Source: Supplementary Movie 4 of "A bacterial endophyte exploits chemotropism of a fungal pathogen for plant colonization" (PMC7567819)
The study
The authors examine how the rhizobacterium Rahnella aquatilis (isolate Ra36) interacts with the fungal pathogen Fusarium oxysporum f. sp. lycopersici (Fol) and with tomato roots, using mutants, plant infection tests, chemotaxis assays and live microscopy.

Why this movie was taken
It is part of the close-up description of living bacteria together with a Fol hypha, without a plant. According to the methods, drops of Ra36 and Fol were spotted 30 mm apart on minimal medium with urea, and hyphae were viewed 48 h after the two colonies had merged. The bacteria constitutively express red fluorescent protein, shown here in false-colour white on black. The hypha is not shown in a separate colour; the Fol strain in these experiments carried GFP, but only one grey channel is displayed. Single panel, widefield epifluorescence, 40X objective; 170 frames covering about 13.5 s (about 0.08 s apart), clock printed top left. Scale bar 20 µm.

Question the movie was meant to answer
Where are the bacteria relative to the hypha, and what, if anything, do they do over these seconds?

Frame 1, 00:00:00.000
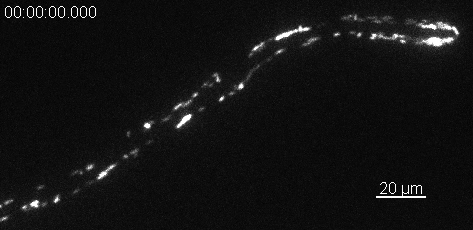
The system pairs a flagellated, root-associated bacterium, Ra36, with a filamentous fungus, Fol, which grows by extending hyphae at their tips. On moist surfaces, hyphae of many fungi hold a thin film of water, and in other bacterial-fungal pairs motile bacteria swim along such films to cross ground they could not cover alone. Hyphae also leak nutrients, and the tip is a major site of secretion. The movie tests whether Ra36 simply sits on the hypha or moves along it; at 0.08 s per frame it is fast enough to catch swimming, but 13.5 s is too short for appreciable hyphal growth or bacterial division.

At the start, Ra36 cells carrying RFP line both flanks of an unlit filament in two broken rows roughly 5–6 µm apart, which meet around a rounded end, most likely the hyphal tip. Almost no cells lie out in the surrounding medium, so the population is confined to the hyphal surface or its film. Cells are sparse along the shaft and packed most densely near the end, perhaps because they are drawn there, or because the film ends or pools there. The longer streaks could be rods end to end or cells blurred by swimming; one frame cannot separate attachment from motion.

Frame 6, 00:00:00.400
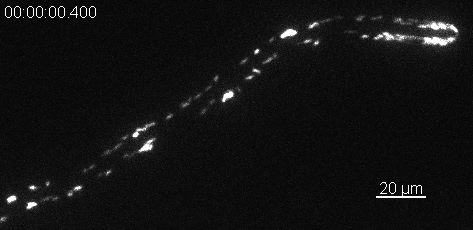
Ra36 is swimming along the hypha, not simply sitting on it. On one flank of the shaft, a bright cell or tight pair travels about 20 µm toward the tip in 0.4 s, roughly 50 µm/s and slowing at the end, while a neighbour on the same flank heads back along the shaft at similar speed. Diffusion would carry a cell less than a micron in this time, and surface gliding or twitching is far slower, so flagellar swimming is the likely cause. Opposite headings on one flank argue against simple flow in the film.

All this traffic follows the hypha, including its bend, and gaps in the rows fill without cells straying outward, which supports confinement in a thin liquid film. Not every cell travels: one stays mid-shaft while changing orientation, perhaps tethered or turning, and bright cells at the bend barely advance. The tip cluster persists, but its cells overlap too much to tell attachment from turnover. The brightest initial streak on the shaft was probably cells passing each other.

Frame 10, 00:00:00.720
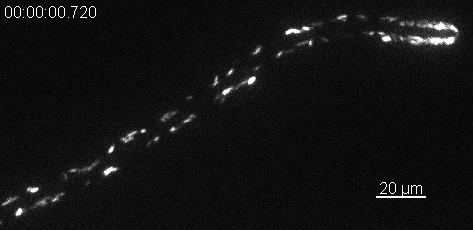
Ra36 keeps running two-way traffic along the Fol shaft, and the traffic now looks partly sorted by flank. On one side of the mid-shaft, most cells I can follow head away from the tip, one steadily covering about 12 µm in 0.32 s (roughly 37 µm/s). On the other flank several swim tipward, including a bright cell or pair that advances about 11 µm, faster toward the end.

The sorting is incomplete: a bright clump on the mainly tipward flank resolves into cells leaving in opposite directions, and the one heading away slows nearly to a stop. Different speeds and opposite headings on one flank still favour flagellar swimming over flow. The bias could be chance; whether cells turn back around the tip is not resolved.

The mid-shaft cell noted before stays put and swings more crosswise while others move by, so it is probably tethered. The tip cluster persists, and no cell clearly leaves the hyphal flanks, consistent with a confining liquid film.

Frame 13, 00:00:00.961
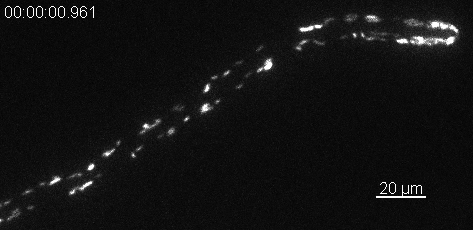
Ra36 keeps swimming both ways along the Fol hypha, and the traffic on each flank is more mixed than it looked. On the mainly tipward flank, the bright cell or pair holds a steady pace of about 39 µm/s for 0.24 s, as expected from continuous flagellar thrust, then overlaps another cell that was probably coming the other way. Across the shaft, one cell heads away from the tip at roughly 60 µm/s, yet on that same flank a bright pair near the bend advances tipward at about 20-24 µm/s. The earlier sorting by flank was therefore local or chance, and flow of the film cannot explain the traffic.

The mid-shaft cell keeps its place about 100 µm from the tip while others slip past it, one of them now lying about 4 µm farther back. Holding station in moving traffic supports tethering, probably by one end, since it still swings.

The tip cluster persists although its inner edges thin and regroup, suggesting some exchange with the shaft. No cell visibly leaves the hypha, consistent with the liquid film still confining them.

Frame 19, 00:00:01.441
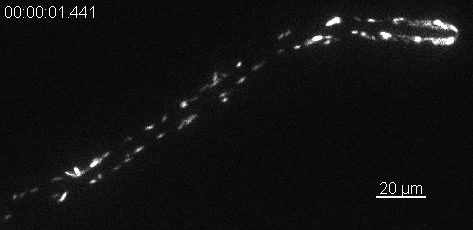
Ra36 cells keep swimming both ways along the hypha, and the bend appears to be one place where they slow. The bright tipward cell or pair sustains its run: it covers about 14 µm in the first 0.24 s (roughly 60 µm/s), then drops to some 25–40 µm/s as it rounds the bend. There it closes on cells that are hardly advancing, so crowding in a narrow film, steering around the curve or motor slowing could all explain the change. On the opposite flank, the other tipward pair holds about 23 µm/s through the same stretch while faint cells pass it heading away, so the bend blocks neither direction.

Far back along the shaft, a bright group stays within a few microns for several frames, with one cell ending nearly crosswise, perhaps a collision or tumble.

The tip cluster has loosened at its inner edge on one flank, where a bright group now sits several microns up the shaft. This supports exchange with the shaft, although most of the cluster remains. Still no cell visibly leaves the hypha.

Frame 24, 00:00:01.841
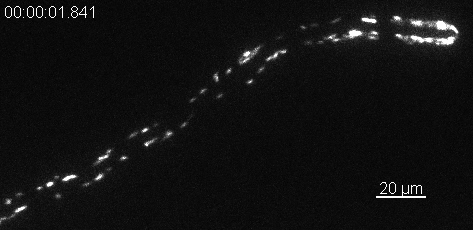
Ra36 keeps its fast two-way traffic along the hypha, and most stops between runs prove brief, so most pausing cells on the shaft are probably turning or colliding, not attaching. The bright group lingering far back breaks up after about 0.2–0.3 s, its signal spreading along the shaft. On the opposite flank, a cell that had lain obliquely realigns with the hypha and swims away from the tip, covering about 17 µm in 0.4 s. The exception is the mid-shaft tethered cell, which stays at its spot and swings, looking briefly hooked as it turns or as another cell overlaps it, while brighter cells move on tipward beyond it.

Bright groups on both flanks pass the bend at about 35–45 µm/s, then slow beyond it; one nearly stops among other cells. That weakens the idea that the curve itself is the brake and favours crowding, although motor slowing remains possible.

A short stretch behind the tip cluster is now empty on both flanks, but the cluster persists. No cell visibly leaves the hypha.

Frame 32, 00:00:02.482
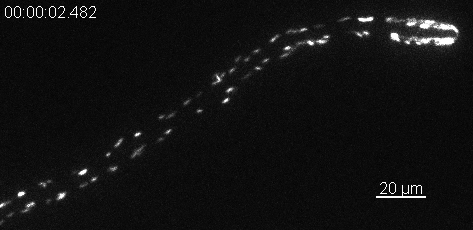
The tip cluster is now visibly gaining Ra36 cells from the shaft. On one flank, a bright cell or tight pair crosses the empty stretch behind the cluster, covering about 10 µm in 0.32 s (roughly 32 µm/s), then stops at the cluster's rear edge. The gap is therefore not a barrier, although it remains open afterward. An arrest exactly where cells are packed favours crowding as the brake, though attachment or a response to tip secretions could do the same.

On the opposite flank, a bright group creeps about 5 µm tipward, then appears about 7 µm back along the shaft within 0.24 s. This could be a flagellar reversal short of the cluster or an exchange with an outgoing cell; overlapping signals prevent a choice.

Elsewhere the two-way traffic continues: far back, one cell leaves a crowded spot and swims tipward at about 40 µm/s. The hooked signal near mid-shaft is again the tethered cell, probably overlapped by a passing one, so this spot marks one anchored cell that traffic can get around. No cell visibly leaves the hypha.

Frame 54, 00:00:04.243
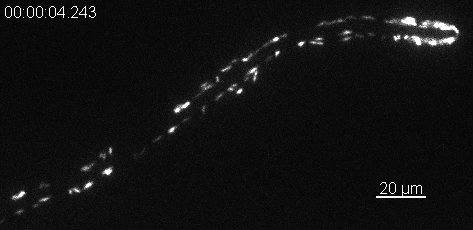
The tip cluster is exchanging Ra36 cells with the shaft and reshuffling internally, so much of it is a moving crowd, not a fixed coating. The bright group that had appeared farther back soon swims in: over about 1.1 s it covers some 20 µm and packs into the rear of the cluster. The sparse stretch behind the cluster fills on both flanks, at one point with a chain of separate cells reaching the rear edge, then thins and is repopulated within about 1.5 s. On the other flank, the compact rear edge breaks up into separate spots while bright bunches appear deeper in the cluster. Signal around the rounded apex persists throughout, so some cells there may be attached, or arrivals may balance departures.

Along the shaft, bunches and empty stretches keep changing place, as expected when swimmers catch up with and pass one another; lasting breaks in the film are unlikely. A V-shaped signal appears across the shaft, tipward of the tethered cell, probably from cells turning or crossing; the tethered cell itself stays put. Still no cell visibly leaves the hypha.

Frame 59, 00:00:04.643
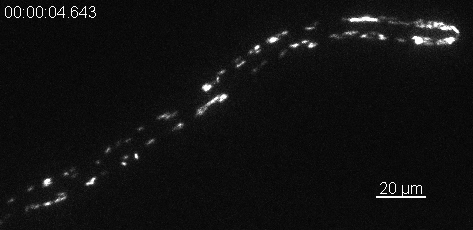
The tip cluster is now visibly losing Ra36 cells. A bright group detaches from its rear on one flank and swims back along the shaft, moving about 19 µm in 0.4 s (roughly 48 µm/s) and stretching from a compact bunch into a streak, as expected if its members swim at different speeds. With the arrivals seen earlier, this shows exchange in both directions. On the opposite flank a bright group at the rear edge barely moves.

Mid-shaft, one bright group lingers for about 0.16 s, then parts: most goes tipward at about 50 µm/s while a fainter portion heads back, from either a reversal or two groups crossing. Ahead of it, the small crosswise cell still swings within about 1 µm of the spot it has held since the start, so it is very probably tethered; not every pause is a brief turn. Across the shaft, the V-shaped signal resolves into cells that move back and bunch behind a nearly stalled one, a transient jam. No cell visibly leaves the hypha.

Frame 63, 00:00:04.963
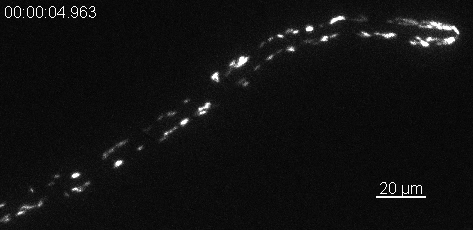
Ra36 runs away from the tip are now ending in slow bunches along the shaft. The group that left the tip cluster slows from about 48 to under 20 µm/s and shortens from a streak to a compact bunch. A bright cell or pair emerges ahead of it, covering about 13 µm in 0.24 s. Farther back on that flank, another bright group runs from the tip at about 60 µm/s, then nearly stops several microns short of a tipward group that has come to a halt at the tethered cell. The anchored cell is now buried under these arrivals, and it may help stop them by narrowing the track. Braking before contact means collision is not the only explanation; dimmer cells in between, film constriction or slower flagellar rotation remain possible.

On the opposite flank, the former jam moves on away from the tip, its bright parts drifting back about 6–9 µm (some 20–28 µm/s), so the cells in it were delayed swimmers.

The compact group at the cluster's rear holds for 0.24 s, then loosens into separate spots, more like crowding than firm attachment. No cell visibly leaves the hypha.

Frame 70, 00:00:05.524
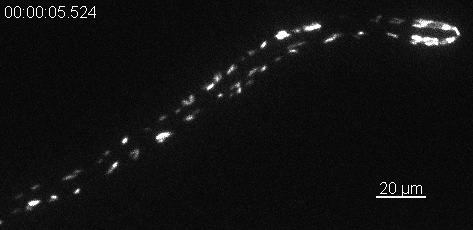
Ra36 bunches on the hypha are proving to be passing traffic states: old ones dissolve while new ones form elsewhere. The bright mid-shaft jam loosens within about 0.3 s into a string of separate cells, so most of its members were delayed, not firmly attached; the tethered cell is again visible at its site. On the opposite flank, farther from the tip, a broken chain gathers into a compact bunch in roughly 0.2 s, probably where swimmers with opposite headings meet. Near the bend, the group that left the tip cluster advances another 7 µm or so, then stalls.

Where the path is clear, thrust is sustained: far back, a bright cell or tight pair swims tipward for the whole 0.56 s, covering about 24 µm (roughly 44 µm/s).

Cells on one flank string out across the gap behind the tip cluster and appear to join it; that limb is now brighter and more compact. Some mid-shaft cells lie side by side, so the film there is probably wide enough for passing. No cell visibly leaves the hypha.

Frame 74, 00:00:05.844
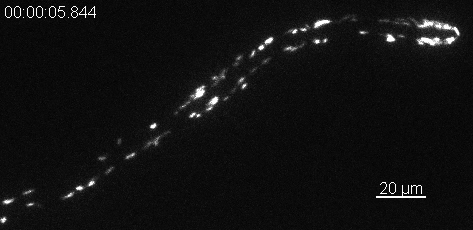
The jams of Ra36 on the hypha are two-way meeting points. The compact bunch that had just formed far back breaks within 0.08 s into streaks that spread in opposite directions, supporting the earlier guess that swimmers with opposing headings met there. New bunches then build mid-shaft on both flanks: on one, a bright cell or pair heading away from the tip slows while a fainter chain closes in from behind, and on the other, several outgoing cells draw together.

On one flank the tip cluster loses another bright cell or pair, which backs out about 8 µm (roughly 33 µm/s) and overlaps a nearly stalled cell in the gap. Arrivals there are therefore not necessarily trapped.

Far back, the compact swimmer followed before continues tipward, covering about 13 µm in 0.32 s (roughly 40 µm/s). With no bright neighbour close ahead it keeps nearly the same pace as in the previous half second, which again suggests that encounters, more than the hypha itself, set where cells slow. No cell can be followed leaving the hypha.

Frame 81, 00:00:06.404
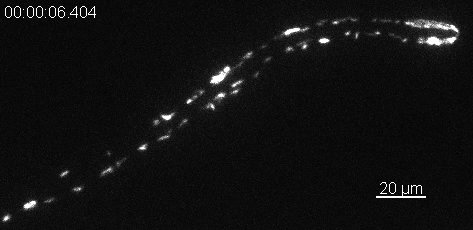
Brightly labelled Ra36 groups now run mostly away from the tip, on both flanks. The nearly stalled signal in the gap behind the tip cluster barely moves for another 0.08 s. It then swims back through the bend, covering about 26 µm in 0.48 s (roughly 60–65 µm/s at first, slower later), so that stall was a pause, not attachment. On the opposite flank, a bend-side group edges about 3 µm tipward, then heads back at roughly 38 µm/s, through either a reversal or overlap with outgoing cells. In E. coli swarms, jammed cells back up with a head-to-tail reversal, usually by rearranging their flagella (PMC7326100).

Mid-shaft, an outgoing group runs at about 50 µm/s, slows, and bunches at the tethered cell just as fainter tipward cells arrive there, another two-way jam that the anchored cell may promote. Tipward traffic continues: far back, a compact swimmer covers about 26 µm in 0.56 s.

One limb of the tip cluster fills rearward by some 5 µm despite these departures, so the cluster is still being replenished or redistributed. No cell visibly leaves the hypha.

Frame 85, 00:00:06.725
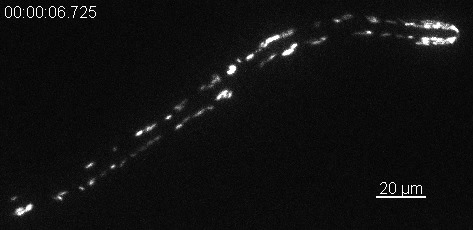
The outgoing runs of Ra36 meet tipward swimmers head-on at the bend, and one stalls there while the other gets through. On one flank the bright outgoing group covers about 7–8 µm in 0.24 s, then stalls as a fainter tipward chain closes on it. On the other flank a bright cell or pair merges with fainter cells for roughly 0.16 s and slows. The signal then separates, with the brighter part moving some 3–5 µm farther back and a faint streak emerging tipward. Cells passing one another is the simplest reading, though reversals within the clump cannot be excluded.

The mid-shaft jam breaks into spots lying partly side by side, and one swims on tipward, so the film again seems wide enough for passing. Meanwhile a tangled bunch forms across the shaft, and another forms far back where two groups converge. A well-separated cell on that stretch swims steadily tipward at about 34 µm/s, consistent with encounters causing much of the slowing.

Within the tip cluster, one bright core disperses but the apex stays occupied, indicating local reshuffling. No cell visibly leaves the hypha.

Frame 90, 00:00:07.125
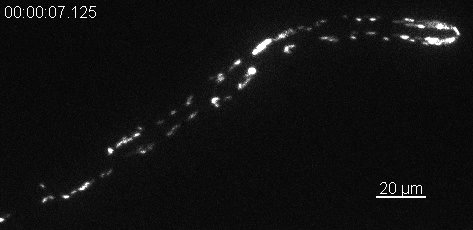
Head-on encounters keep setting the pace of Ra36 traffic on the hypha. On one flank just behind the bend, a bright group runs away from the tip for 0.32 s, covering about 17 µm (roughly 55 µm/s). It then stops within one frame and rounds up as a fainter tipward chain reaches it. Across the shaft, a tipward bunch closes on the group already stalled at the bend, which drifts back slightly, and the two fuse into one elongated clump about 10 µm long. Far back, a compact swimmer holds about 39 µm/s tipward until it meets an outgoing chain, where the bright signal barely moves for the last 0.08 s. Stopping on contact at three places strengthens crowding as a main brake, although motor reversals cannot be excluded.

The mid-shaft tangle and the far-back bunch disperse within about 0.2 s, so these jams remain temporary. The tip cluster loosens at its rear on both flanks, but the apex stays occupied. No cell visibly strays off the hypha.

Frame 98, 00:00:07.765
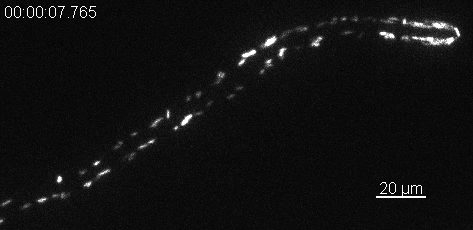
Head-on meetings do not always stop Ra36. The bright group that had stalled behind the bend barely moves for another 0.08 s, then runs back along the shaft, covering about 31 µm in 0.56 s (roughly 55 µm/s, fastest at first). It stays compact as fainter cells lie directly ahead of it and others then appear behind, so it probably slips past tipward swimmers. My emphasis on contact as a main brake was therefore too strong: traffic density, film width or motor state probably decide the outcome.

Across the shaft, the fused clump at the bend holds for about 0.5 s, then splits into two parts some 11 µm apart, through passing or reversal. Far back, another bunch forms and spreads along the shaft within about 0.4 s.

At the apex, a short crosswise rod keeps its position and angle throughout while signal behind it reshuffles, making it the best candidate for an attached or wedged cell. No cell visibly leaves the hypha.

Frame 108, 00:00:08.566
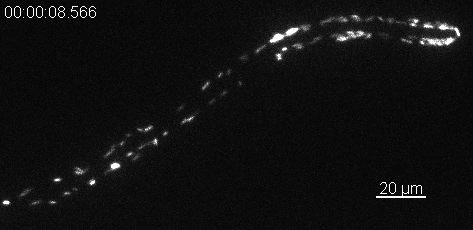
Ra36 slows in encounters without fully stopping. The bright, compact cell or group running back along the shaft covers about 34 µm in 0.8 s. It drops from about 43 to 25 µm/s and rounds up mid-shaft, then recovers to 45–60 µm/s as a chain of fainter cells strings out tipward behind it. Cells probably jostle past one another and regain thrust; this jam costs time without reversing the run.

At the bend, the two parts of the split clump both creep tipward at about 10–17 µm/s and draw closer again. That split therefore need not have been two groups passing; this looks more like a slowly moving crowd.

On the opposite flank, a streak leaves the tip cluster's rear at roughly 55 µm/s, leaving a sparse gap, and bunches where tipward cells had been approaching. Far back, a nearly stationary cell sets off away from the tip at about 46 µm/s, so that pause was brief.

The crosswise apex rod still holds its position with only slight rocking, strengthening the case for attachment or wedging. No cell visibly leaves the hypha.

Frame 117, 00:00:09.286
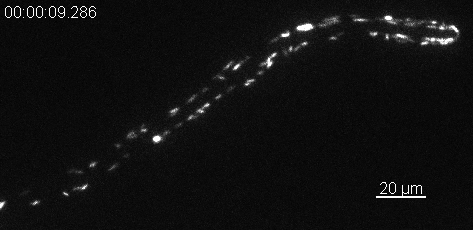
The brightest Ra36 object on the shaft reverses. The compact cell or group that had run some 65 µm from the bend stops for about 0.16 s, then swims back tipward along the same flank, covering about 20 µm and peaking near 50 µm/s. It remains isolated enough and far brighter than its neighbours through the turn; the cells heading on away from the tip are faint, so crossing explains this poorly. A change in flagellar rotation or bundling is the likely cause.

At the bend, the slow crowd sheds cells in both directions but does not disperse. A front group runs at about 70 µm/s toward the tip, a small group peels off the rear and swims back about 11 µm in 0.32 s, and the bright core creeps some 10–13 µm tipward, nearly stalling at the end. Its members are therefore partly held-up swimmers that regain speed once the film ahead clears.

Mid-shaft on the other flank from that crowd, a tipward group covers about 29 µm in 0.72 s, slowing as outgoing cells bunch ahead of it. The tip cluster's rear thins, with separate cells in the gap behind it. The apex rod is still distinct and in place, so it remains a good candidate for an attached cell. No cell visibly leaves the hypha.

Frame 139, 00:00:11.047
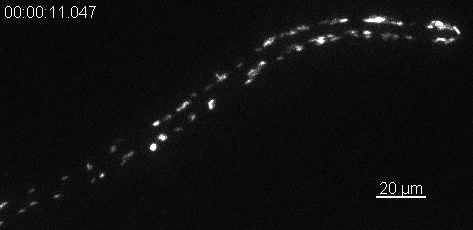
Ra36 reverses in two places along the Fol hypha. Behind the mid-shaft, the bright object that turned back earlier swims tipward in spurts, after a short backward step, and nearly stalls some 20 µm on. It then retreats along the same flank, slowly at first and then at about 25–30 µm/s, ending close to where it began. It is the brightest cell or group there throughout, so repeated reversal fits better than crossing.

On the other flank, the crowd's bright core runs about 27–30 µm from the bend toward the tip in some 0.8 s, then slows to about 20 µm short of the apex. There it bends into an oblique rod-like signal and swims back, at about 25–30 µm/s, covering some 10 µm. This second turn happens at the rear of the tip cluster, so reaching cells that are packed there may prompt cells to turn.

The tip cluster thins, and its rear clears on both flanks, leaving cells in roughly the last 12 µm. Near the apex one limb loses about 40% of its RFP signal within 0.4 s, too fast for bleaching, so cells have left or moved out of focus. The crosswise apex rod keeps its place. No cell visibly leaves the hypha.

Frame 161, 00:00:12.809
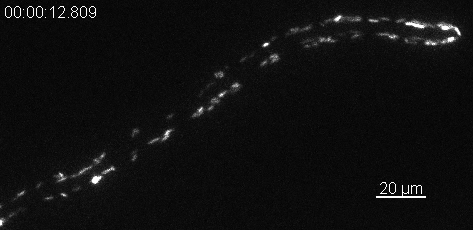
The tip cluster partly refills from the shaft, reversing some of the thinning just seen, so its occupancy follows incoming and outgoing Ra36 traffic. On one flank, the bright group that had turned at the cluster's rear first swims on away from the tip, to about 53 µm from the apex, and there turns again. It then runs back tipward, covering nearly 30 µm in about 0.9 s (roughly 33 µm/s), pauses behind the cluster for about 0.2 s, and reaches its rear. One group can therefore visit the tip, leave and return within seconds. By the end, cells line both flanks almost continuously through the former gap, though the limb that lost most cells stays well below its starting signal. The apex rod keeps its place, so one attached or wedged cell probably sits within this changing crowd.

Farther back, the compact bright object that had reversed carries on away from the tip, covering some 27 µm at 26–50 µm/s. It then nearly stalls for about 0.9 s, drifting slightly tipward while fainter cells rearrange around it. This pause outlasts most earlier jams, suggesting crowding, reduced thrust or brief tethering. No cell visibly leaves the hypha, consistent with a confining liquid film.

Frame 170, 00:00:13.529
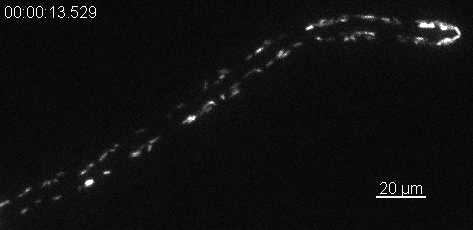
Reversal recurs at the end of the movie: the brightest far-back Ra36 object again turns around on one flank of the hypha. It swims about 9 µm away from the tip at 31–39 µm/s, slows to about 14 µm/s, then backs up some 6 µm tipward at 13–18 µm/s. This follows its earlier and larger turns farther along the shaft. It stays compact and brightest throughout, and finally stands alone, so crossing cells explain this poorly. A change in flagellar rotation or bundling is the likely cause, although fainter cells stringing out tipward show that it was also in traffic.

The tip cluster reopens a gap behind it on both flanks as the group that had just arrived pushes about 5 µm deeper, again fitting fluctuating occupancy. The apex rod is still in place, and another cell now lies against it on the other limb, so the two form an arc.

Mid-shaft, the tethered cell is still at its spot after 13.5 s. Otherwise Ra36 patrols the hypha in both directions and no cell is seen leaving, probably within a film along its surface. What draws cells to the tip remains untested here.

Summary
Ra36 uses the surface of a Fol hypha as a two-way swimming track. At 0.000 s, RFP-labelled cells line both flanks and gather most densely around the rounded end, probably the hyphal tip. By 0.400 s, cells or tight groups swim in opposite directions at tens of µm/s. This speed, with opposing headings on one flank, fits flagellar swimming and excludes simple flow. The cells probably swim in a thin liquid film.

Traffic stays uneven. Groups bunch where opposing cells meet, then disperse, usually within a second (mid-shaft and far back, 5.5–5.9 s; at the bend, 7.1–7.8 s). A few cells do not travel: one swings at a fixed spot about 100 µm from the tip for the whole movie, and a rod stays at the apex. Bright groups also reverse: one object on one flank near 8.7, 9.9 and 13.1 s, another between bend and tip near 10.5 and 11.4 s.

The tip cluster gains cells by 2.482 s, loses a group by 4.643 s, thins by 11.047 s, partly refills by 12.809 s and partly reopens by 13.529 s. Its signal ends below where it began, only partly through bleaching. The apex stays occupied throughout.

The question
The movie clearly shows where the bacteria are and that they move. Ra36 cells stay along both flanks of an unlit filament and around its end, and swim along it in both directions. Frames from 0.000 to 0.400 s establish this; 4.243–4.643 s shows exchange at the tip, and 7.125–8.566 s a sustained run. No cell was seen leaving, though dim or out-of-focus cells could be missed.

It answers why only partly. The hypha and film are not visible here. In the companion bright-field movie, a hypha of similar width (about 5 µm) lies within a pale outline, probably the film's edge, with cells along its wall and crowded at its tip. Without a flagellar mutant, or cells near an inert fibre, the movie cannot test the need for flagella, chemotaxis or fungal signals. In a cheese-rind bacterium, swimming in the film on hyphae does need flagella (PMC5780524).

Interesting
1. Tip occupancy is dynamic, and the same bright group can approach, leave and return within seconds (10–13 s). Cells may be held near the tip by secretions, a dead end in the film, or attachment. I am confident of the exchange, not its cause. Photoactivating tip cells would measure residence time; chemotaxis mutants and hypha-sized glass fibres would separate attraction from geometry.

2. Reversal along one flank is part of the traffic. The brightest object turns at 8.7 and 9.9 s after runs of some 65 and 20 µm, and stays the brightest through each turn. In E. coli swarms, backing up frees jammed cells (PMC7326100). Confidence is fairly high that it turns, low about how. Faster imaging with stained flagella would show whether bundles rearrange; a smooth-swimming mutant should test whether motor switching is needed.

3. A tethered minority may shape the traffic. The anchored mid-shaft cell is passed freely at times, yet groups bunch at it near 5.0 and 6.4 s. It could be a small obstacle or the start of attachment; two jams are too few to tell. Longer movies, comparing jams at anchored cells with jams elsewhere, and adhesion mutants would test this.

